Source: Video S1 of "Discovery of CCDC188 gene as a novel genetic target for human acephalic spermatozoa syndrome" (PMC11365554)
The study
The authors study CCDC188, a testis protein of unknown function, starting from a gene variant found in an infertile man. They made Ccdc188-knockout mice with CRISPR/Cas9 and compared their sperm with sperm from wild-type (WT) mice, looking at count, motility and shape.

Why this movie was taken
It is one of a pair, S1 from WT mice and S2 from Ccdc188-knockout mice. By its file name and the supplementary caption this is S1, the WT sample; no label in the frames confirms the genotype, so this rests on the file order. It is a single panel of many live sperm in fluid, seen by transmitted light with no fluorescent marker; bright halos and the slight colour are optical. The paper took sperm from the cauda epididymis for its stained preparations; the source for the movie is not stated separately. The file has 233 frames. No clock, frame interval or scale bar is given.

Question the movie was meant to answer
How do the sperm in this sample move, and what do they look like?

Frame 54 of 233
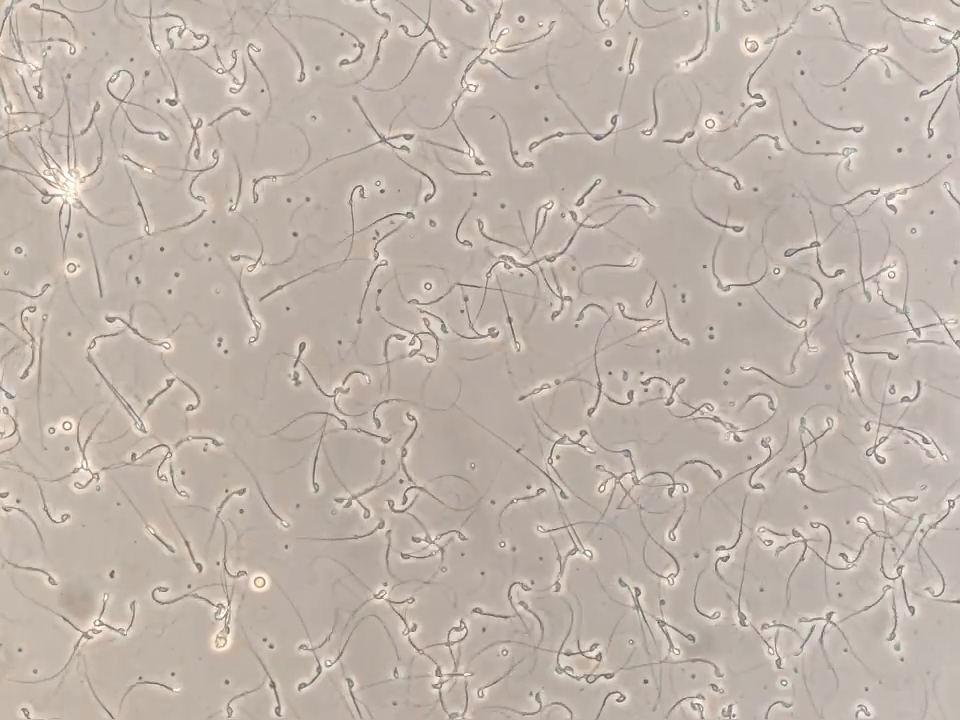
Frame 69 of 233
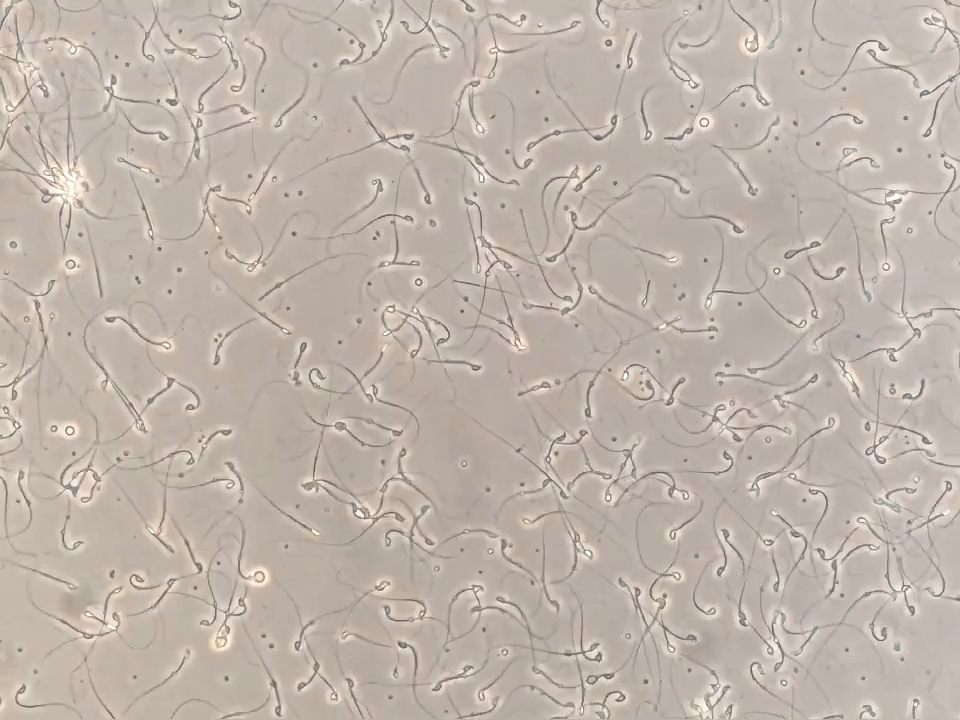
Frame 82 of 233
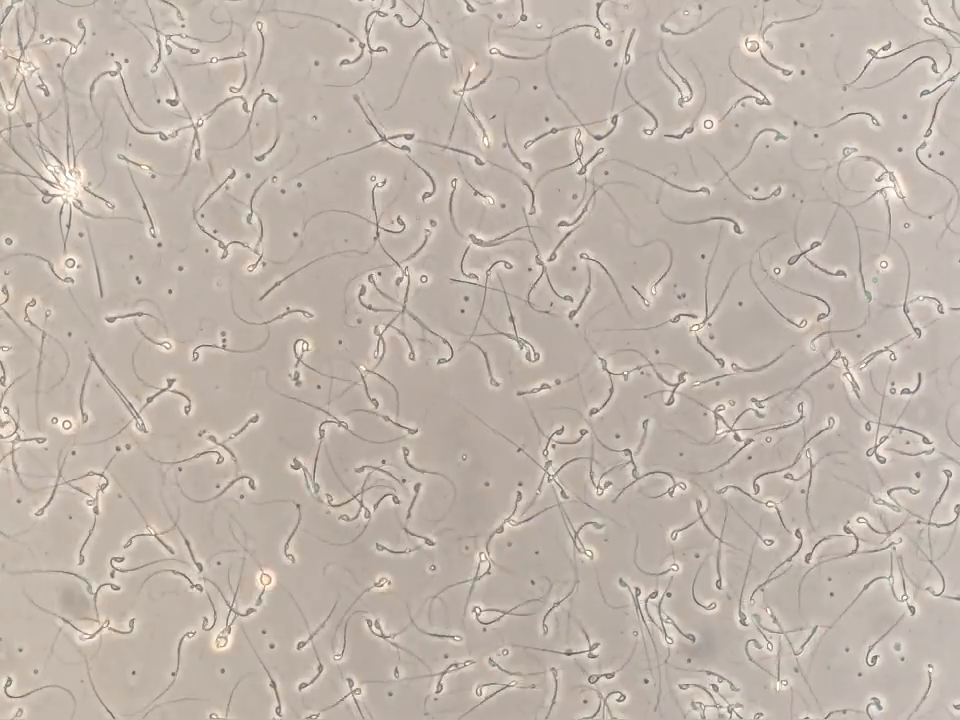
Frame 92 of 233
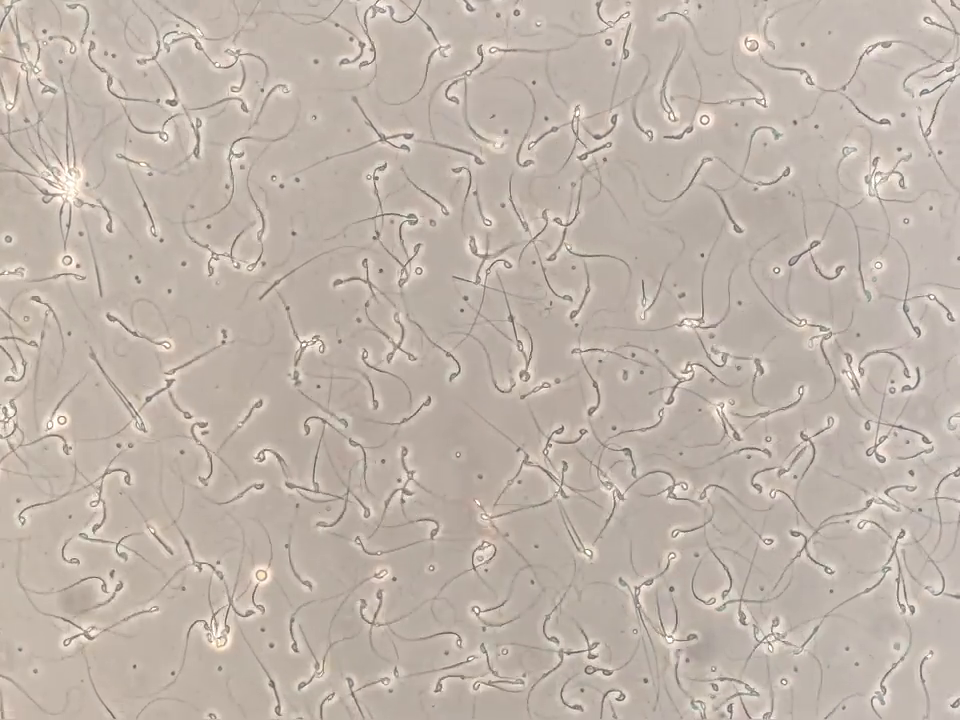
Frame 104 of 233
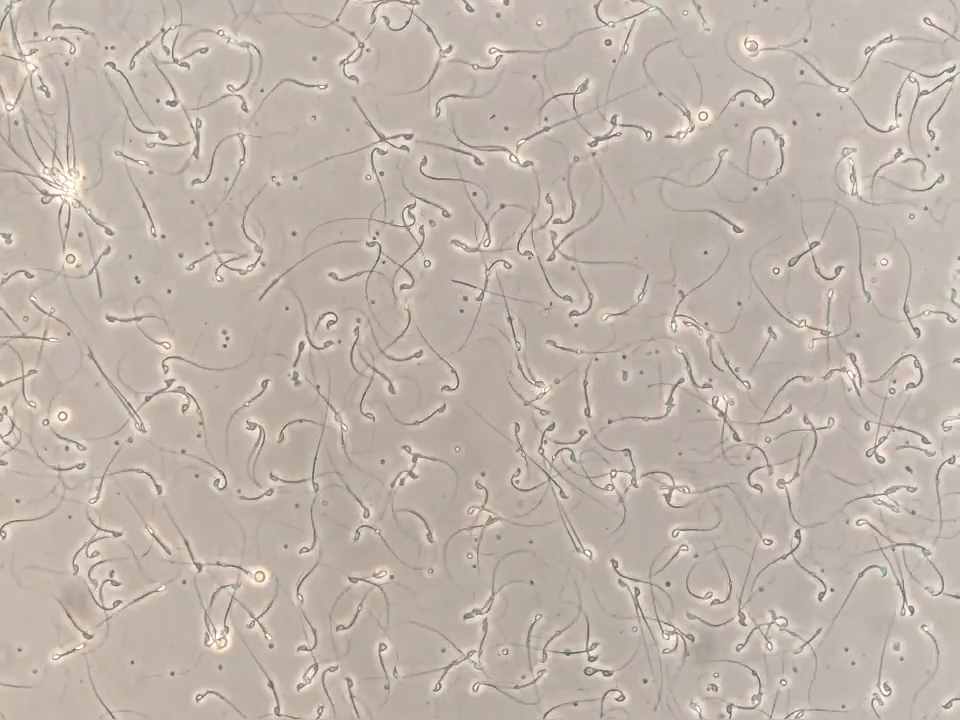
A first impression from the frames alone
All three pauses of a tethered sperm stop in a hook of the same direction. Seen: near frames 47, 87 and 193-199 the midpiece is held sharply curved behind the head, each time convex to the same side, and the beat then resumes. Inference: a reversible arrest with dyneins on one side staying dominant, rather than random stalling or fuel loss. A calcium rise or an obstacle on the glass are both possible. Established: mouse sperm can bend toward or away from the head hook, and bend direction depends on calcium signalling.

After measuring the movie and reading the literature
One stuck mouse sperm stalls toward one side
In the wild-type movie, one mouse sperm stuck by its head stalls in 3 of its 26 measured beats, all 3 times bent away from the hook of its head, and one other stuck sperm shows longer holds to the same side; the cause is untested.

The cause cannot be tested here: there is no calcium signal, no energy readout, no frame rate, and the only other movie shows headless sperm. What follows is behaviour in two cells.

A sperm is stuck by its head beside the open space at upper right. I traced its midpiece through the movie. Of 26 usable beats, the median lasts 6 frames and three last 16, 17 and 19. In all three the midpiece stays bent to the same side for 10-13 frames, against 0-4 in the other 23, and reaches 62-70 degrees against at most 50. The opposite half of the beat keeps its 3-4 frames. The first reader's three events with one direction are confirmed.

Enlarged frames show the hook of the head pointing out of the bend in 3 of 3 events, so the bend is anti-hook, and no roll of the head is seen between events.

"Pause" fits only partly. The first two events are a slow deepening of the bend; only the third is nearly motionless. The sharpest curvature sits at or inside the innermost point I could measure. A clean outward run on release was measured only in the third event and seen by eye in the second.

Of 12 other stuck cells or windows viewed, one, near 792,524, also holds and releases. Its four anti-hook holds last about 16, 15, 51 and 49 frames, the last cut off by the end of the movie; only the third is cleanly still. Hook direction was readable in four of six enlarged cells, all four anti-hook, two of them rhythmic beaters without stalls. This is not a population rate.

The likeliest account is a delayed switch from the anti-hook bend to its opposite; that is inference. Contact remains open: another tail is near or crossing in all three events, though none is seen on the stuck part, and crossings elsewhere bring no stall. Attachment of the head may exaggerate one side. Fuel loss fits the target poorly after the first two events, but beats after the third are slower, and the second cell may be running down. A frozen video is excluded.

The source text, Fig. 1 and the supplement's searched text do not mention this; Fig. 2 and Figs. S1-S3 were not opened as images. The nearest paper opened, PMC3854790, describes anti-hook bending in tethered mouse sperm; non-propagating one-sided bends are known in drug-treated sperm (PMC10061002). What remains new is brief, reversible holds on that side, in one cell clearly: a modest new case of a known behaviour.

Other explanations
(1) Contact or adhesion, 0.2. For: in 3 of 3 events another flagellum is near or crossing: under the head at 41-48, touching the distal tail at 84-90, crossing it at 191-199. Against: none is seen touching the stuck proximal bend at 84-88 or 193-197; crossings around 100-113 come with no stall; the second cell holds through 127-177 with none visibly on its midpiece, though a stationary head lies close. One focal plane cannot exclude it. (2) Head attachment lets the head pivot farther to one side, so any slowing looks one-sided, 0.15. For: the head swings with the bend. Against: the tether is constant but only 3 of 26 cycles stall; may act jointly. (3) Fuel loss or a dying cell, 0.1 for the target, more likely for the second cell, whose holds lengthen. For: cycles after event 3 are slower (9 and 10 frames, though tails cross there). Against: normal cycles after events 1 and 2. (4) Frozen or duplicated frames: excluded.

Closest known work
Nearest opened: PMC3854790 (passages). Same: head-tethered mouse sperm, pro-hook and anti-hook bending; capacitated wild-type sperm show both, Cris mutants stay anti-hook with altered calcium regulation. Differs: bias of a beat; the passages read describe no held bend that releases. Left as new: brief spontaneous holds confined to the anti-hook half-beat, in one cell clearly and a second with longer holds. PMC10061002 (passages opened): drug-treated reactivated sperm at high calcium form a bend that does not propagate, likened to sea urchin quiescence; it cites Gibbons and Gibbons 1980, not opened. Same: one-sided bend failing to propagate. Differs: drug-induced, not mouse. PMC4354980 (passages opened): tethered wild-type mouse sperm, spinning and no rolling; no held bend in the passages read. PMC11560130 (opened, keyword passages uninformative): abstract reports standstill after acrosomal exocytosis with calcium. A Chang and Suarez paper on pro-hook/anti-hook signalling is recalled from memory only; the id tried was unavailable.

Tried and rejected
Frozen or duplicated frames: rejected. Local frame difference as pause detector for the target: uninformative (4.2-4.3 in holds, 3.2-4.9 outside) because passing sperm dominate; path tracing used instead. Static arrest: only event 3 comes close. Head roll between events: not seen. Permanently hooked cells at 510,260 and 628,692: hook unreadable, not counted. Cells at 836,278 and 528,170: rhythmic deep anti-hook bends, not isolated stalls. S2 as control: no heads.

